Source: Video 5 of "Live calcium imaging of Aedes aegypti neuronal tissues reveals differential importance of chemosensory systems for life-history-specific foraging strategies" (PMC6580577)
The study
The authors made a mosquito strain that carries the calcium indicator GCaMP6s under the polyubiquitin promoter, intended to express in nearly all tissues, and use it to record nerve and muscle activity together in adults and larvae, with tests of chemical stimuli.

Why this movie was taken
It is part of the first description of the strain in larvae, whose cuticle is transparent. It shows the head of one live second-instar (L2) larva in the otherwise wild-type background (GCaMP6s/+/+), on a Leica SP5 confocal at 10x. Green is GCaMP6s, brighter when calcium rises; the grey-white background is probably transmitted light. Single panel. By the methods, such larvae lay ventral side down on double-sided tape in air, wetted now and then with a brush, and the head was imaged from the dorsal side. Regions measured in the head included brain areas and retractor muscles, but none is labelled in the frames. The methods give at least 15 s of inactivity, then 35 s more; whether and when a stimulus was given here is not stated. No clock or scale bar is printed, and many video frames are repeats.

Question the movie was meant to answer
Does the GCaMP6s signal change over time in the larval head, and if so where and when?

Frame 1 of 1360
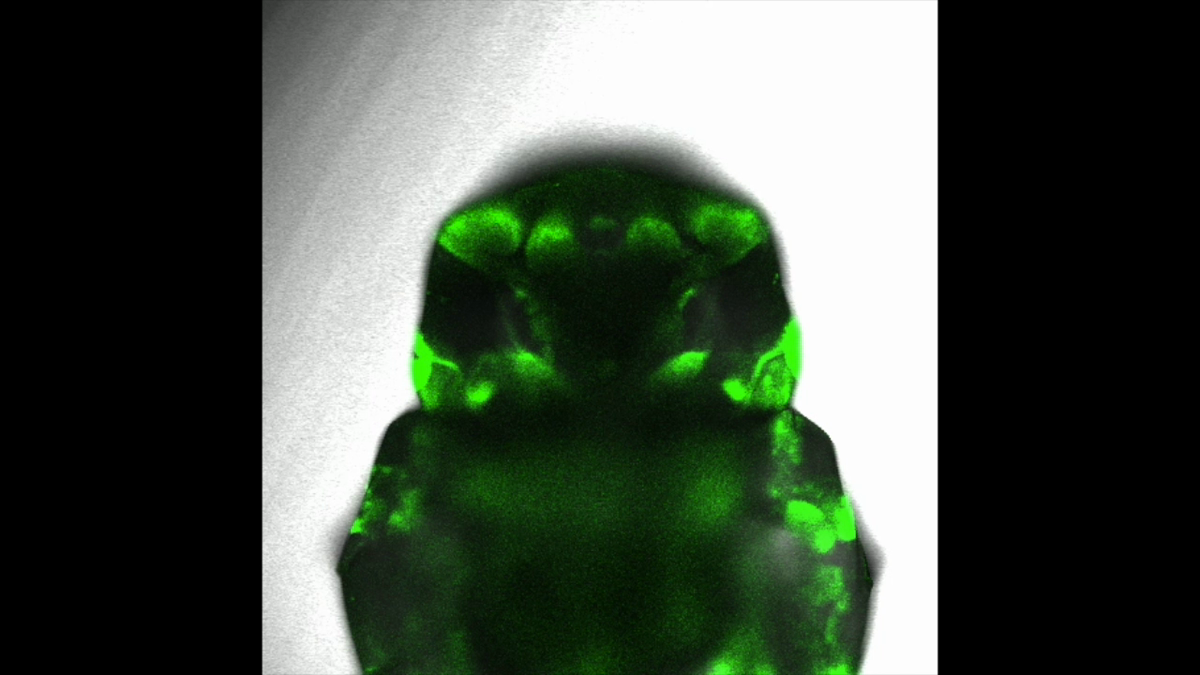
This second-instar larva's head packs a brain, sense organs and feeding muscles under a cuticle clear enough to image through. In mosquito larvae generally, motor neurons drive muscles that sweep the mouth brushes, work the mandibles and retract head parts. Each muscle contracts when excitation releases calcium from its internal stores, while active neurons admit calcium through voltage-gated channels. GCaMP6s, driven by the polyubiquitin promoter, brightens when it binds that calcium, so one recording can follow nerve and muscle together, though the sensor's slow decay blurs fast spikes. The experiment asks which tissues change their calcium, and when.

At this first moment the head shows a mirror-symmetric pattern: paired rounded masses at the front, perhaps tissue at the antennal bases and muscles serving the mouthparts, and paired oblique patches toward the back, possibly brain margin or retractor muscle. The strongest signal lies at the posterior sides of the head, and irregular clumps in the lateral thorax are probably fat body or muscle. The central head is dim, as is the neck.

The symmetry suggests mostly a resting baseline set by anatomy, but one frame cannot separate high calcium from abundant sensor, thicker tissue or a favourable focal plane. Dim regions need not lack GCaMP6s or be inactive.

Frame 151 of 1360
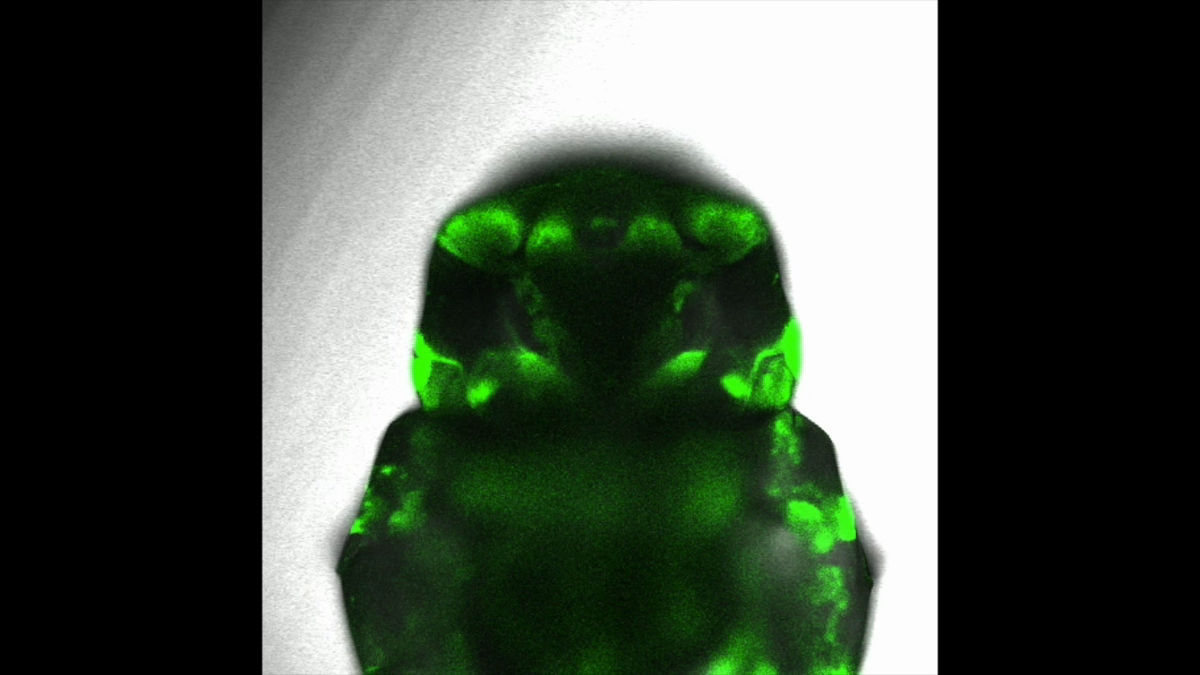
The larva's head muscles stay at rest for nearly all of this interval, then the soft tissues of the head make a small, sudden movement inside a capsule that does not move. The paired thin strands between the front masses and the posterior patches keep their shape until the last scan. They then change together on both sides: one tip broadens into a loose loop and the other becomes a shorter, thicker hook. The tissue edges at both rear corners of the head shift in the same scan, while the thorax stays as still as before.

GCaMP6s holds steady in the front masses and the posterior patches. The region between the strands and the midline gains only about a tenth, too little to separate from tissue moving into the optical section, so there is no good evidence yet of a calcium rise. A brief pull by a muscle inside the head is the likeliest cause, because a pulse of body-fluid pressure should probably have moved the thorax too. The puller could lie outside the optical plane, or be a muscle whose GCaMP6s has not yet had time to brighten. The unchanged paired masses support the earlier reading of a resting baseline.

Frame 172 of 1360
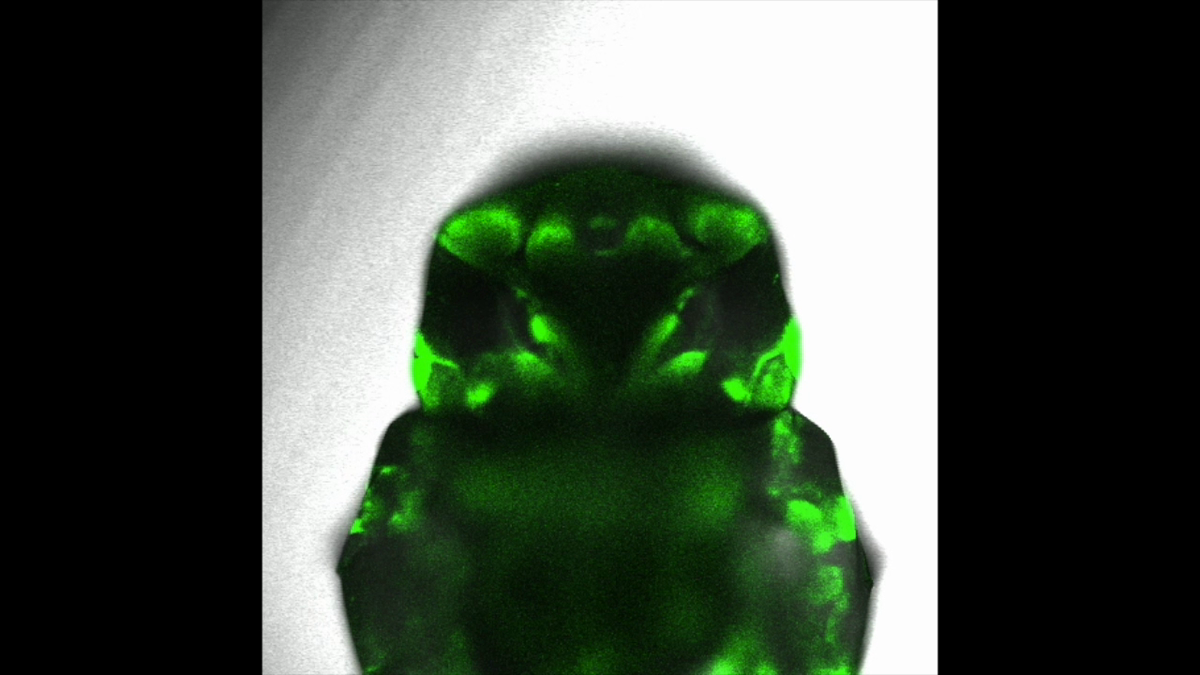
A matched pair of oblique muscles in the mid-head has probably just been excited, giving the first good candidate for a calcium rise. Between one scan and the next, GCaMP6s roughly doubles in both bands, which run from the thin strands backward toward the midline in a V. The bands were dim before, while the posterior patches beside them, the sides of the head and the thoracic clumps hold nearly steady, so the response is local.

The rear corners return to their resting outline in this same scan, and the strands draw back into slender hooks close to their resting shape. The movement seen one scan earlier was therefore probably this contraction, brief and already ending, with GCaMP6s brightening behind it. With tissue back near its rest position, movement into the optical section is an unlikely main cause of the bright V. A faint crescent also appears behind the small midline structure at the front, either tissue pulled into view or a small midline muscle sharing the calcium rise.

Both sides respond together, as if motor neurons on the two sides fire at once. The strands may belong to the active muscle or its attachment. No stimulus is visible, so the contraction could be spontaneous.

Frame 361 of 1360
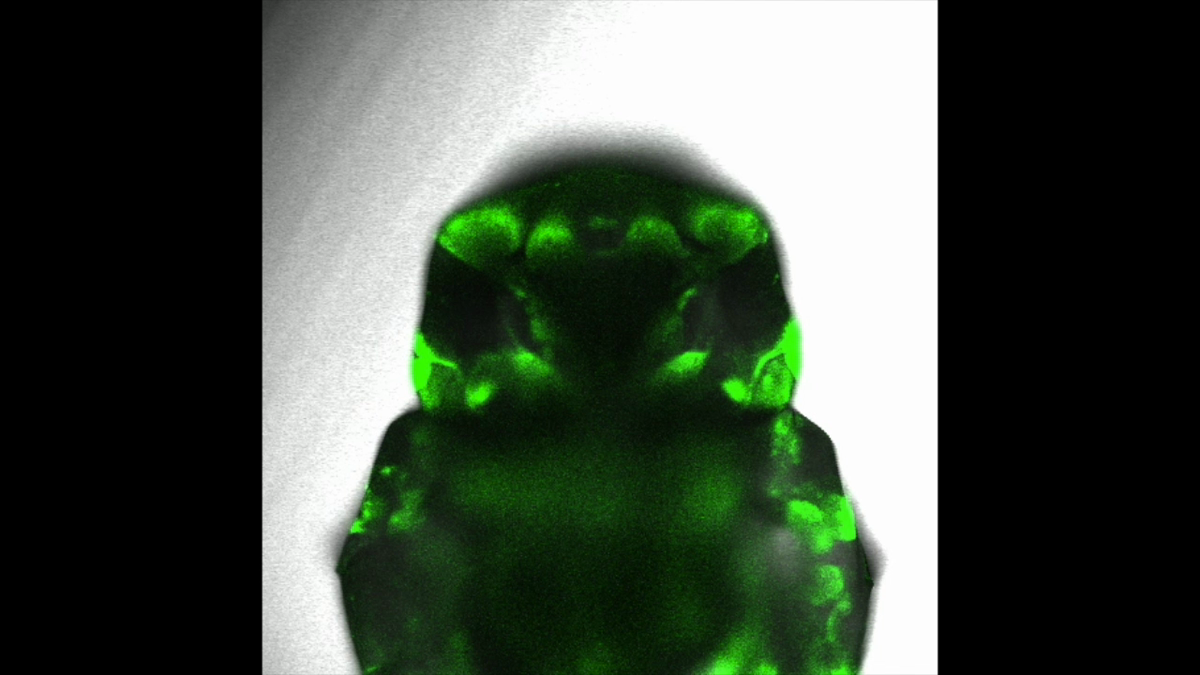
The paired mid-head muscles relax, contract again and then relax once more, so the earlier brightening was one of at least two calcium transients. GCaMP6s fades in both oblique bands over two scans, then returns to its earlier strength before half of the interval has passed.

The second contraction can be seen directly. For one scan both bands swing inward, so the V narrows, the strands loosen, and the two inner front masses slide slightly forward together; in the next scan all of these are back in place while the bands stay bright. The signal then declines smoothly, about halving every 35 to 40 video frames, in tissue that no longer moves. The shortening is therefore much briefer than the GCaMP6s signal, whose tail probably reflects calcium uptake into the internal stores blurred by slow unbinding from the sensor. The crescent behind the front midline structure fades over the same scans, so it too may carry a calcium signal.

The posterior patches and head sides stay steady, which argues against focus drift. Both sides rise and fall together, which suggests a shared motor command, perhaps from a feeding circuit in the suboesophageal ganglion. Two bouts cannot establish a regular rhythm.

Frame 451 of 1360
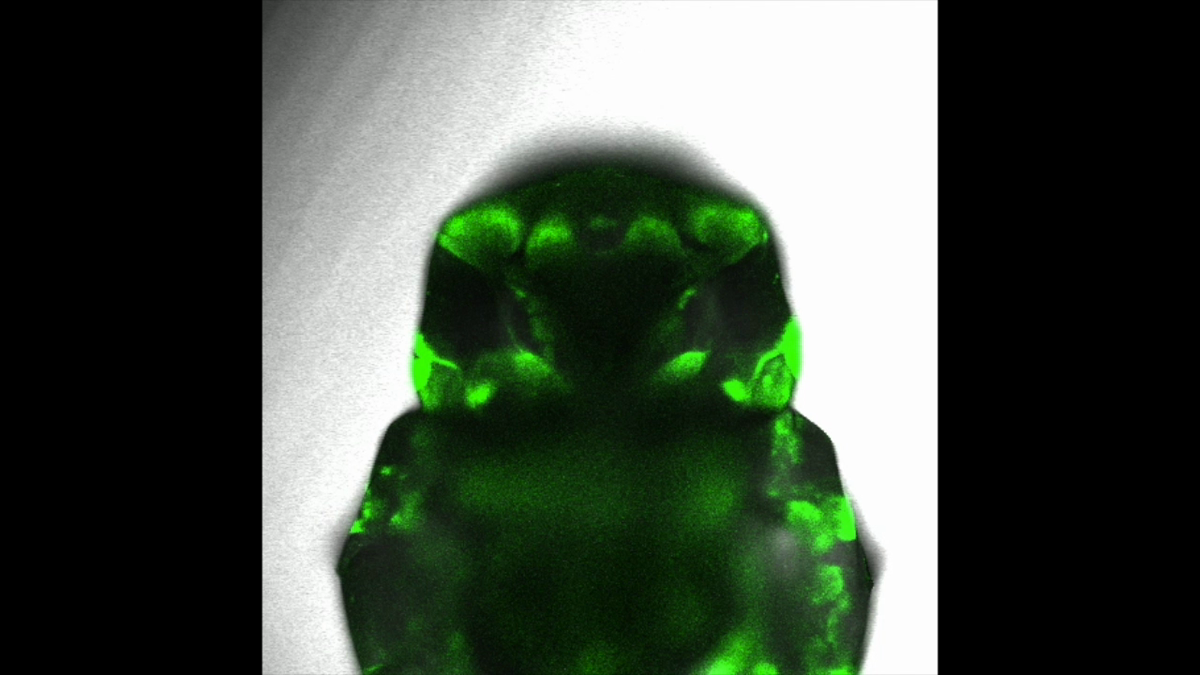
The paired mid-head muscles finish relaxing and stay quiet, with no third calcium transient visible. The little GCaMP6s signal left in the oblique bands fades further on both sides to its resting level, while the thin strands settle into short, slender hooks and the crescent behind the front midline structure almost disappears. This slow tail probably combines calcium uptake into the sarcoplasmic reticulum with the sensor's slow release of calcium.

The front masses, the posterior patches and the sides of the head stay nearly constant, so the drop is not a general loss of signal such as bleaching. The central thorax stays flat too. One side of the thorax behaves differently: a lengthwise strip and the bright patch behind it gain roughly a tenth, slowly and without moving. That is far slower than a muscle transient, and could be rising muscle tone or tissue settling gradually into the optical section. The quiet spell makes the two earlier bouts look like brief, intermittent motor commands rather than a continuous feeding rhythm, though a longer record is needed to tell.

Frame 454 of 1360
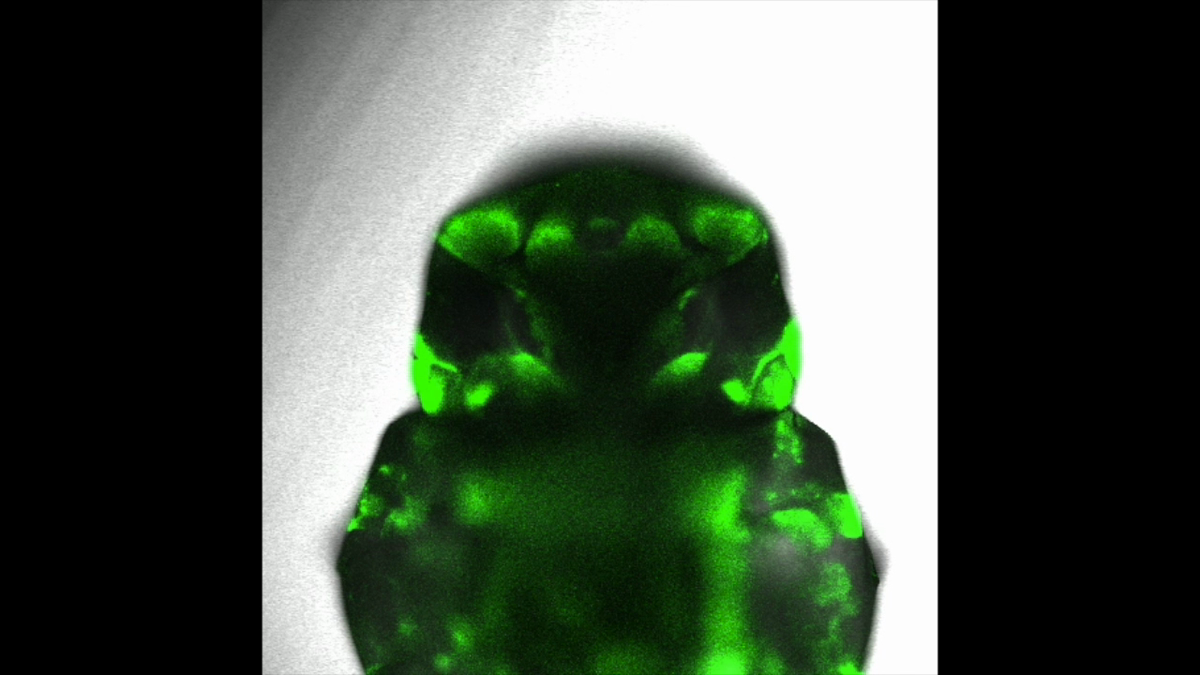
A different motor group has probably been excited: muscles of the thorax and the back corners of the head, while the mid-head pair that fired earlier shows no signal. GCaMP6s brightens abruptly in a lengthwise band along one side of the thorax, and in a smaller patch at the matching front level on the other side. It also rises in the rear part of the tissue at both back corners of the head. Those corners keep their outline and the head capsule does not move, so a real calcium rise is most convincing there, perhaps in muscles that hold or turn the head on the neck.

The thoracic band could be longitudinal body-wall muscle. Nearby clumps change shape and the thorax widens slightly on both sides, so some of its brightening may be tissue moving into focus. The uneven response between sides fits a weak bend or twist of the body.

The change stops along one level of the head, with everything in front of it still at rest. A confocal image is drawn line by line, so the front of the head was probably scanned just before the bout began. Its calm here therefore does not show that the trunk acts alone or first. No stimulus is visible.

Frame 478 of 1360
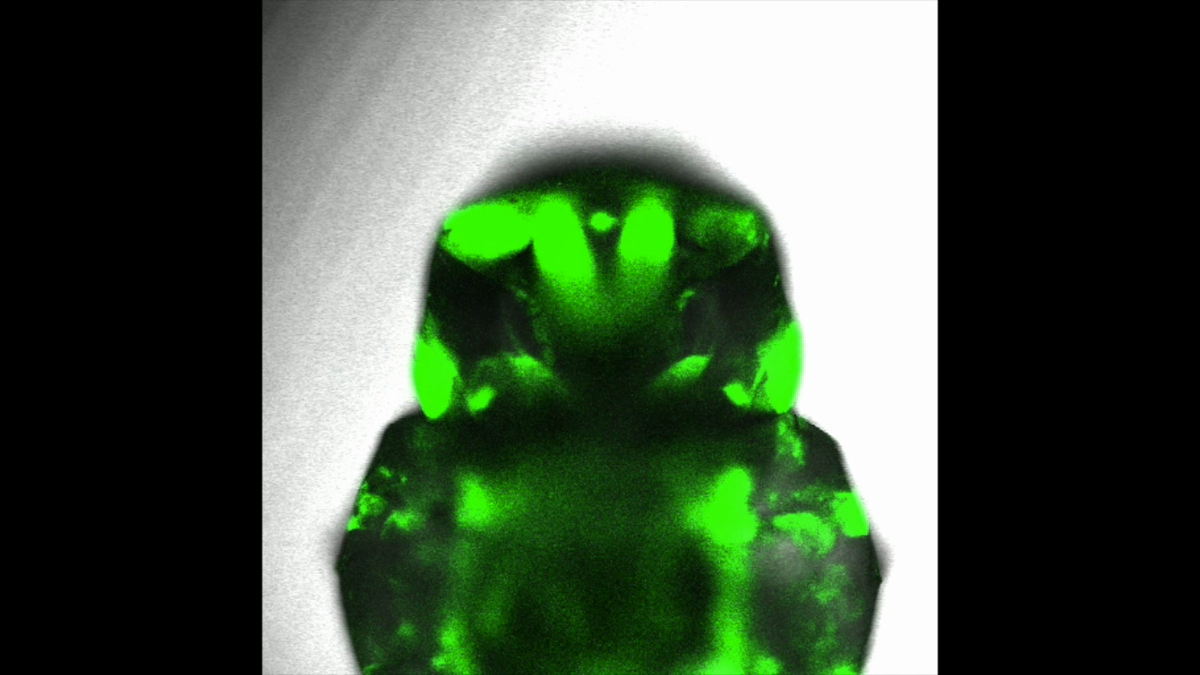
A much larger motor bout is now visible in the front of the head, together with the thorax and rear corners. GCaMP6s saturates in the two inner front masses and extends backward from them as broad bands converging toward the midline. This elongated shape makes them probably muscles, perhaps labral or mouth-brush retractors. A small midline spot between them also lights up. The head outline and posterior patches hold steady, so a focus shift cannot easily explain such a large rise.

The outer front mass saturates on only one side, opposite the stronger thoracic band, while its partner gains only about a tenth. Left and right are therefore not always driven together, perhaps because one antennal-base muscle is activated alone. Tissue at both rear sides of the head fills in completely, and the thoracic bands strengthen, though movement may contribute there.

The front of the head was last scanned only just before the thorax began to respond, so head and trunk could have started together; the order cannot be read at this scan speed. The earlier mid-head muscles do not clearly rejoin. Head and trunk are probably co-activated, perhaps in a struggling movement.

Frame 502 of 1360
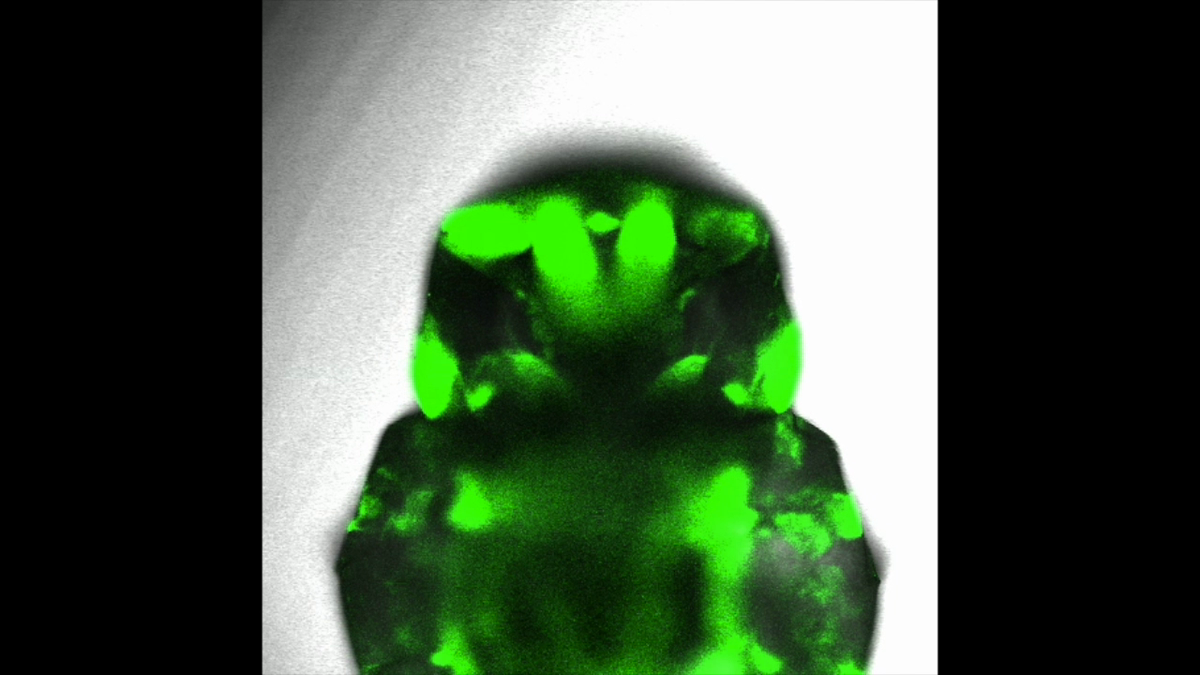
The larva's head and trunk muscle response grows further. In the thorax the stronger GCaMP6s band thickens backward and toward the midline, and the matching patch on the other side becomes brighter and fuller. The lateral thoracic clumps change outline and the thorax edge shifts slightly, so the trunk is moving. The growth is probably continued motor drive to longitudinal trunk muscles, plus shortening muscle bulging or sliding into the optical section.

In the front of the head the inner bands are saturated at their cores, which hides any rise there, but the saturated zone itself spreads by about a sixth and the unsaturated rear parts brighten on both sides. Calcium is therefore still rising in these muscles, so motor drive has probably continued rather than ended after a first burst. The small midline spot widens sideways, perhaps drawn by the neighbouring muscles or recruited with them. The single bright outer mass stays saturated and the other remains dim, so the left–right difference is sustained. The steady posterior patches argue against a whole-head focus shift, and the earlier mid-head pair still does not join.

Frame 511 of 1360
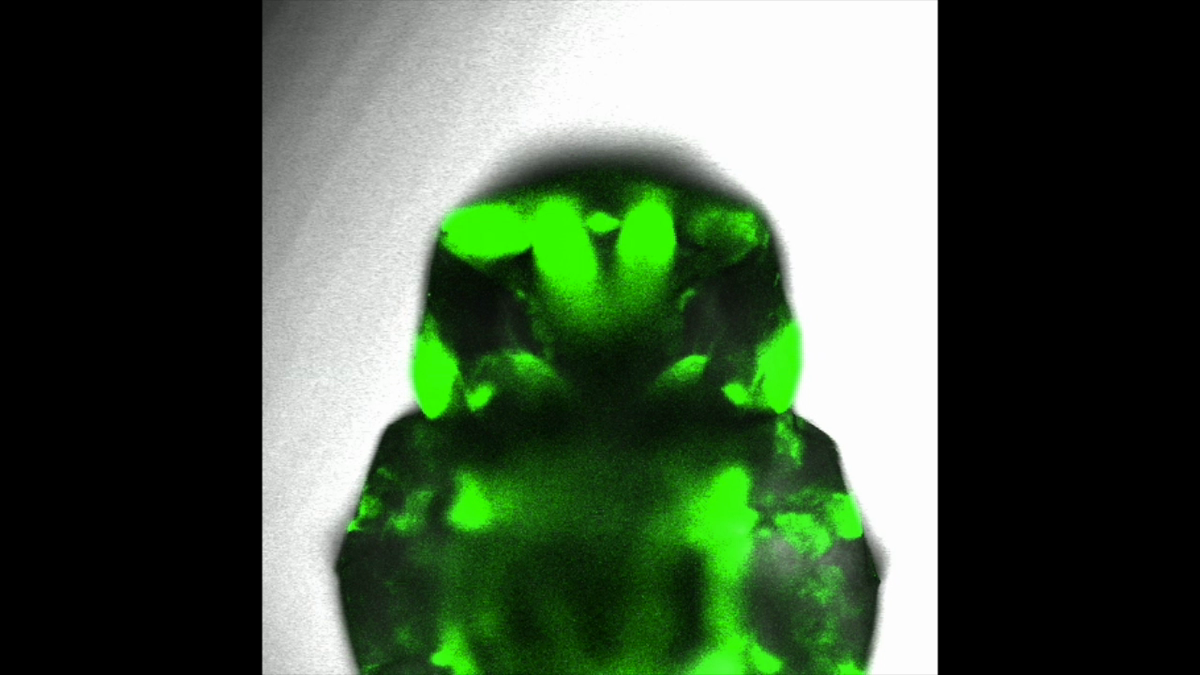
The larva's head and trunk muscles cannot be seen to change here, because no new scan was taken: this view repeats the last one. The inner front bands, the single bright outer mass, the rear corners of the head and both thoracic bands show the same GCaMP6s level and shape, and the other outer mass and the mid-head pair stay dim.

The stillness is therefore no evidence that the contraction is being held. Whether motor drive continues, or calcium is already being pumped back into the sarcoplasmic reticulum, remains open.

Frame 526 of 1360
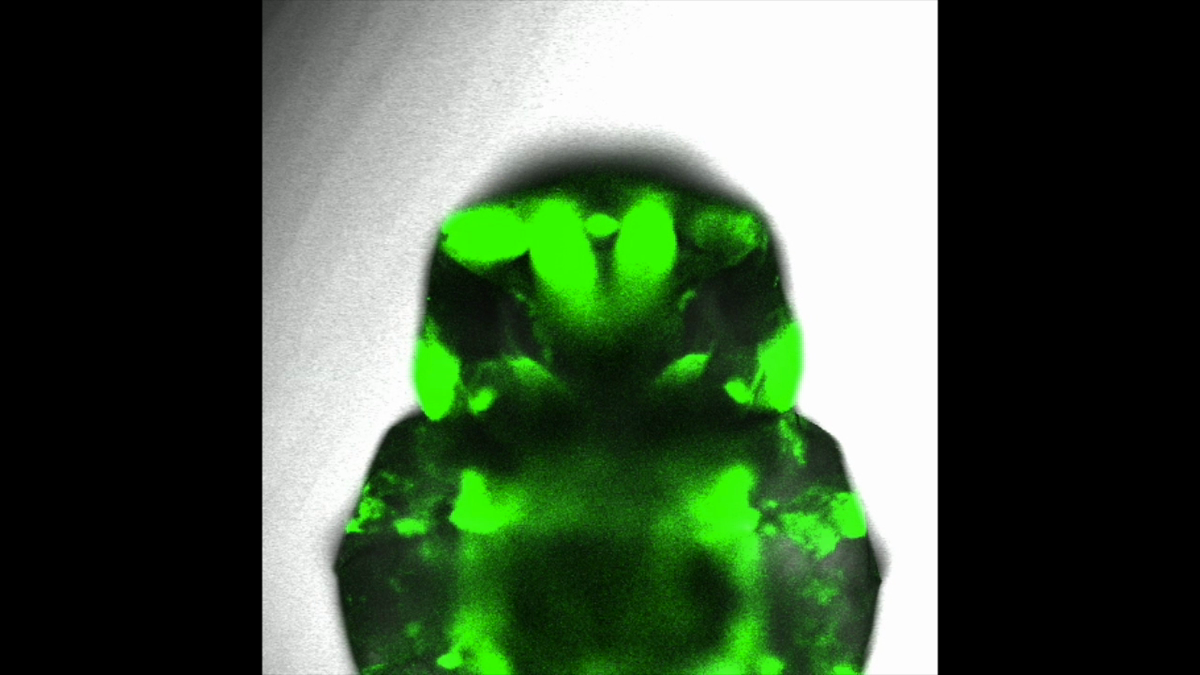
The larva's trunk contraction is becoming more even from side to side, as muscles on the weaker side of the thorax catch up. On that side, GCaMP6s spreads from the front patch toward the midline and now fills a faint lengthwise band running back to the next bright patch. The stronger band opposite dims behind its front patch and shifts outward. Motor drive may be shifting between sides, as in the side-to-side wriggling of mosquito larvae generally. A slight roll of the trunk could do the same by carrying one band into the optical section and the other partly out. The lateral clumps on the newly active side change shape, so movement probably contributes.

In the head, the inner bands spread further backward on both sides, their saturated zones growing by an eighth to a quarter and the rear parts brightening, so drive to these muscles is still rising. The midline spot becomes a little fuller, and only one outer front mass is bright. Its asymmetry outlasts the trunk's, which suggests that head and thoracic muscles, though active together, are not locked to one left–right command. The mid-head pair remains quiet.

